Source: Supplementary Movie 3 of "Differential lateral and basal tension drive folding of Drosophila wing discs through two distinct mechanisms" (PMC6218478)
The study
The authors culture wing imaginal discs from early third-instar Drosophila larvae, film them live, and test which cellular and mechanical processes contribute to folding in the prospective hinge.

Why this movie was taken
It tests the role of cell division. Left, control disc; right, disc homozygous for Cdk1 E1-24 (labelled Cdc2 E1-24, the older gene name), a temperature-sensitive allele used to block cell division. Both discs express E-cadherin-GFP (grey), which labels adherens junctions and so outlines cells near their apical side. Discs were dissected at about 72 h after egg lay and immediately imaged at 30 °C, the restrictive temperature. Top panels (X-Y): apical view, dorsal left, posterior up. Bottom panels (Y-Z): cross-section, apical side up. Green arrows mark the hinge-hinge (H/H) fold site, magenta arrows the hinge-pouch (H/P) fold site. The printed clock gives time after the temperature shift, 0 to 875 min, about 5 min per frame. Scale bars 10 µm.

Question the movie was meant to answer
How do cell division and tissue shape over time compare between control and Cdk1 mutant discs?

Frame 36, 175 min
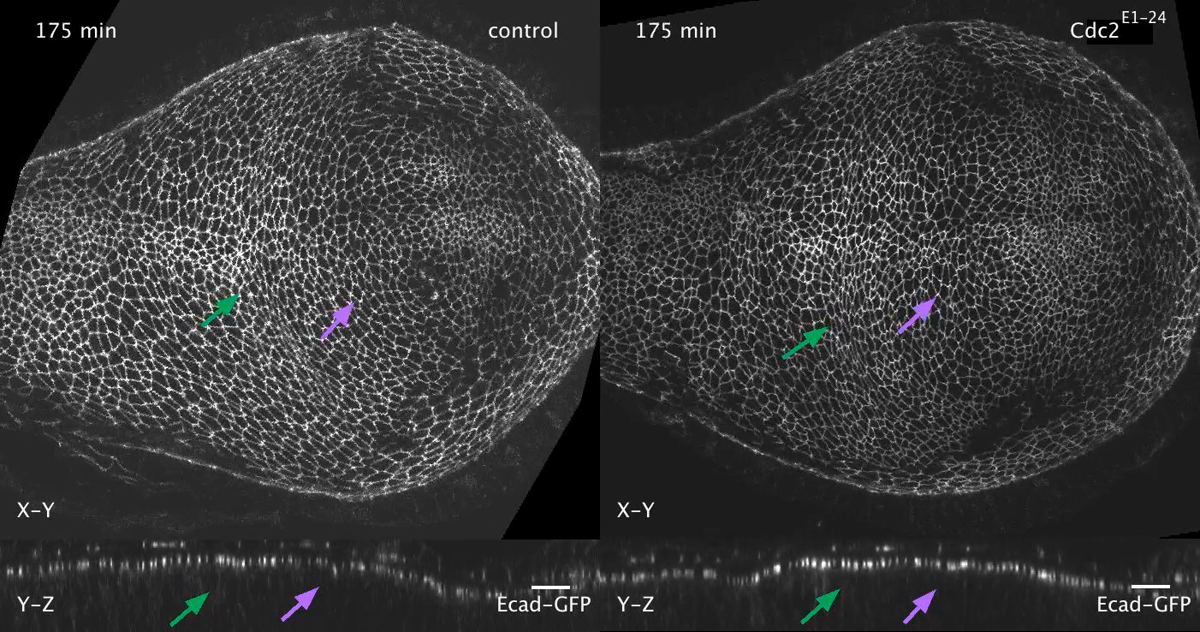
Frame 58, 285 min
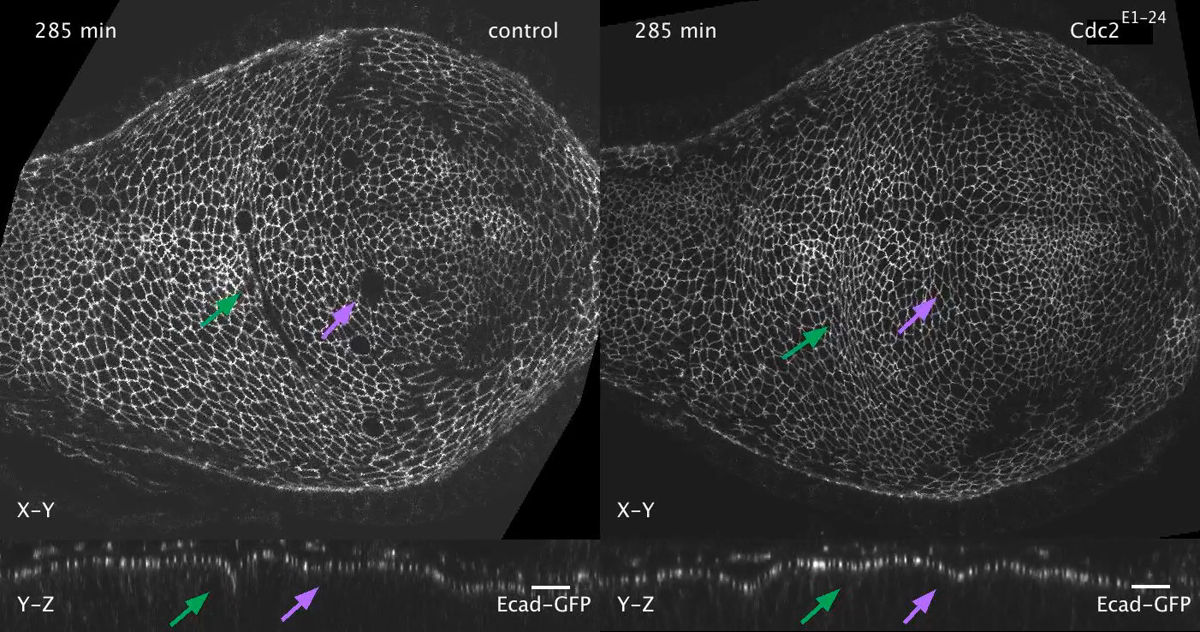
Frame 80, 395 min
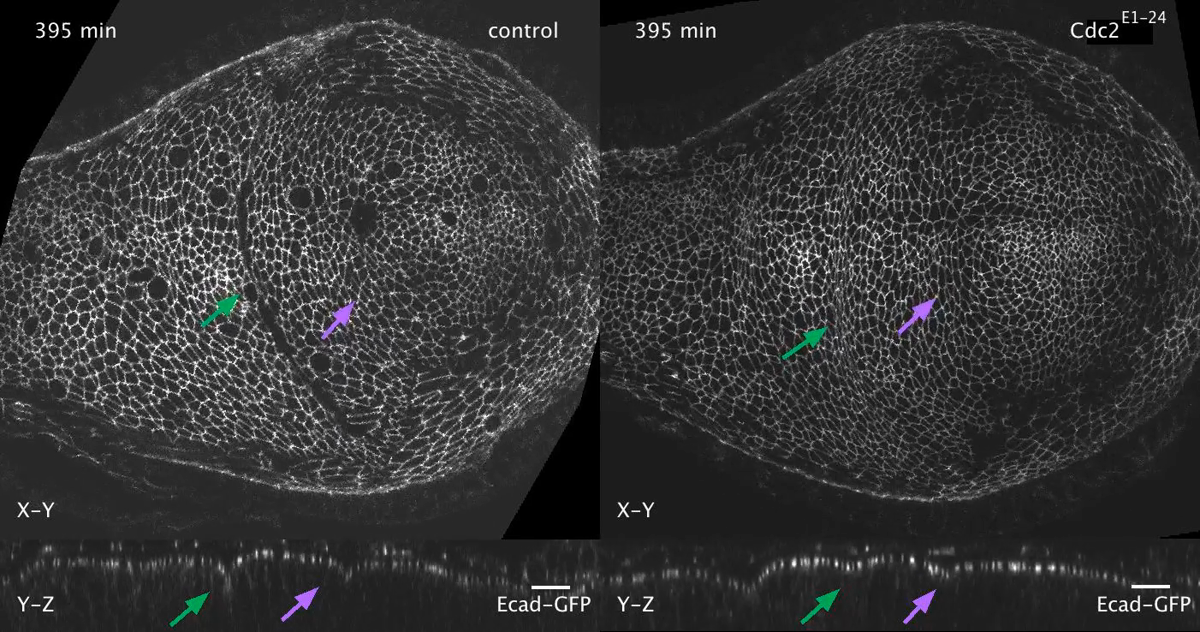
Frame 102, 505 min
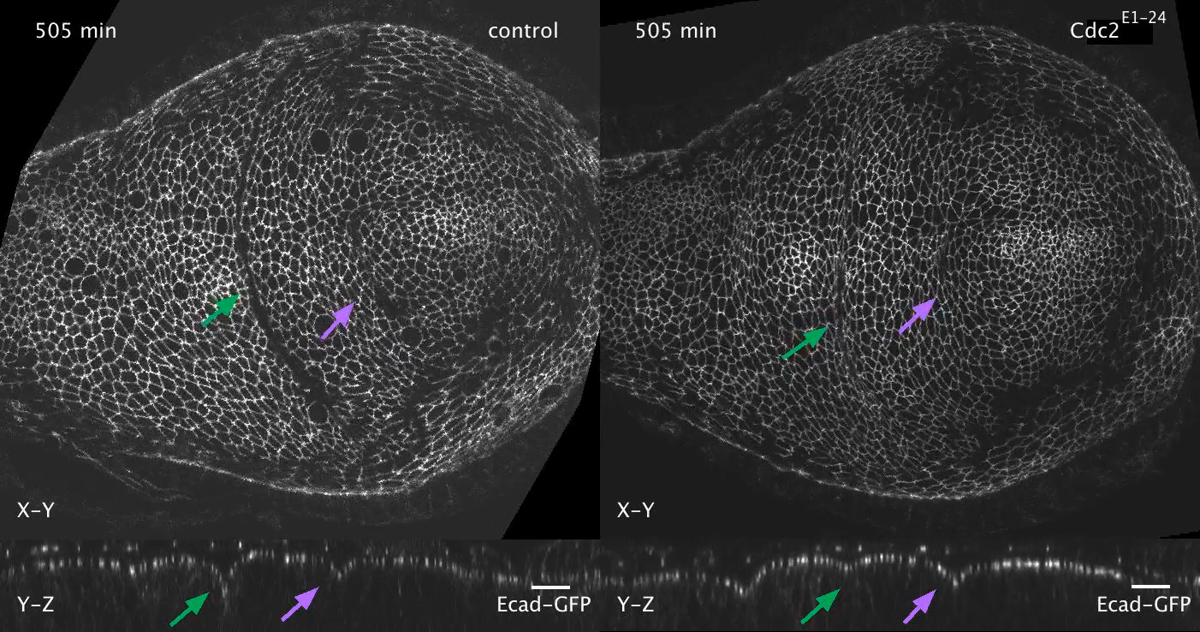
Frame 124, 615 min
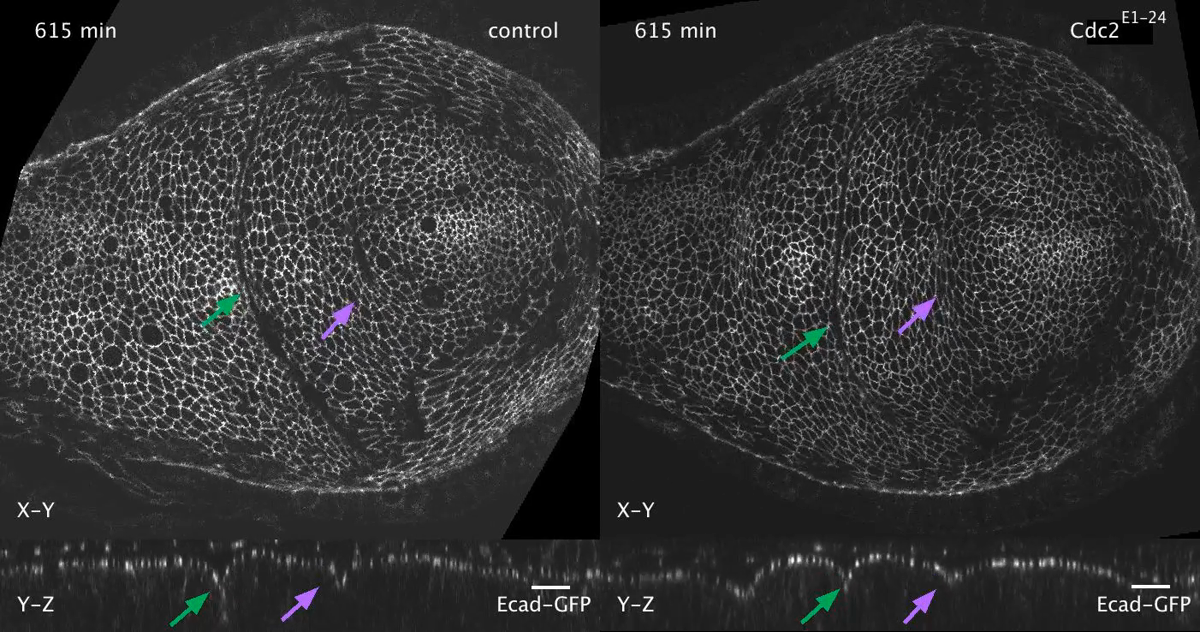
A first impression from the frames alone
Fold order is reversed when division is blocked: H/P forms before H/H. Seen: the control's H/H site dips 2 µm by about 205 min, is a steep notch by 285 min, and its H/P dip holds only from about 370 min. The mutant's H/P dip stays above 2 µm from about 320 min, while its H/H site stays near 2 µm until about 515 min. A general slowing from the mutation or culture should delay both folds, but only H/H lags. Inference: division, crowding or recent cell-cycle history may assist H/H selectively, so the two folds may depend on different mechanisms. With one disc per genotype, a difference in age or mounting is a serious alternative.

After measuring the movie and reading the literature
One non-dividing wing disc folded in reverse order
In the one filmed fly wing disc whose cells had stopped dividing, the hinge-pouch fold formed nearly on schedule, but the central hinge fold that normally comes first sank three to five hours late, so the usual order was reversed; why is unknown.

What cannot be tested comes first: there is one mutant disc, so neither repeatability nor cause can be settled from this paper's movies.

In a growing fly wing disc the central hinge (H/H) fold normally forms before the hinge-pouch (H/P) fold. The source paper's fixed series shows this, Movie 1 shows it live, and an independent study calls HH the first fold.

In 1 of 1 Cdk1 mutant disc the order is reversed in cross-section. At 3 µm depth the control gives H/H 245 min then H/P 425 min; the mutant gives H/P 450 min then H/H 545 min. The mutant order held in 27 of 27 measurement settings at each of five thresholds, and a second measure agreed. H/H is 190-320 min late and H/P only 20-55 min, so general slowing is not enough. Limits: at 2 µm the control folds are only 15-30 min apart, and the apical view confirms the late H/H groove (about 500 min, against 205-235 in the control) but not clearly the earlier H/P.

Could missing divisions be the reason? Whole-disc mitotic-like cells in the control rise as its H/H fold opens, and the mutant has one or fewer per frame. But position speaks against a local trigger: none were detected within 10 µm of the control H/H line from 100 to 260 min, when that fold began, while they gathered near H/P, the fold that is hardly delayed in the mutant. They do appear near H/H at 320-400 min, so help with deepening remains possible. The authors' cell counts also lag in culture, so both rises may mark recovery from dissection.

The mutant disc also differed from the start: a 3.9 µm notum-hinge step against 0.9 µm and smaller pouch cells. Against reading too much into this, wild-type Movie 1 also has an early notum-hinge groove. I still judge a disc-specific difference in shape, stage or history most likely (inference, about 55%), with background or early Cdk1 loss (18%) and division itself (15%) behind it.

The paper says 'timely' and tells reviewers 'similar timing'; Fig. 2 shows only 0 and 874 min. Its central claim, that folds form without division, stands. 'Similar timing' fits H/P but not H/H in this disc. Nearest paper opened is Tozluoglu 2019, where reduced hinge growth alters the H/H fold; a late H/H and reversed order in a division-blocked disc is what remains unreported. The needed test is both folds timed in many stage-matched discs, including the mutant at permissive temperature.

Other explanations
1. Loss of division selectively slows H/H (about 15%). For: whole-disc mitotic-like cells in the control rise from 1.2 per frame (100-195 min) to 6.6 (300-395), as H/H opens and deepens; the mutant averages 1 or fewer. Near H/H the control reaches 1.56 per frame at 320-400 min, so help with deepening is possible. Against: 0 near H/H at its onset, while most local ones were near H/P (1.0 per frame at 210-260 min), yet mutant H/P is hardly delayed. Detector recall is imperfect and unvalidated. Both time courses may reflect culture recovery (division lag).
2. Background, or partial Cdk1 loss before the shift (reared at 25 °C), e.g. slower basal matrix loss (about 18%). No basal signal is shown; untested.
3. Mounting or section plane (about 10%). One section per disc; the late H/H is seen apically in several bands, the early H/P much less clearly.
4. Measurement artefact (about 2%). Survives all settings and a second measure.

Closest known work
PMC6218478 (source, opened): same experiment; reports folds without division, not their order or the H/H lag.
Nearest other paper opened: PMC6838681 (Tozluoglu 2019, passages): calls HH the first fold; reduced hinge growth in a wingless spade-flag mutant loses a fold, interpreted as HH merging with HP. Same: H/H depends on hinge growth. Different: long-term undergrowth and fold loss. Left as new: H/H late and order reversed in one Cdk1 disc.
PMC11961693 (opened at passages): basal wing-margin fold; no passage found on division or hinge-fold order.
PMC5126554, PMC2039746, PMC3669132 (not opened): from abstracts, other fold regulators.
Kondo & Hayashi 2013 (not opened; listed): title states that mitotic rounding accelerates invagination, the idea the source cites.

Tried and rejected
General slowing as sole cause: rejected, H/P lags 20-55 min against 190-320 for H/H. Threshold or trace choice: rejected. Different discs in figure and movie: rejected. Local mitotic rounding as trigger of control H/H: not supported (0 detections within 10 µm at 100-260 min). My earlier view that an early notum-hinge groove is atypical: weakened by Movie 1. Normal variability: Movie 1 has a strong H/H groove by 99 min AAI and a lasting H/P groove only by about 249-279. Movie 6c shows an H/P dip as deep as or deeper than H/H for parts of about 35 min, so H/P dips fluctuate. Movies 2, 5 and 7 not usable for order.

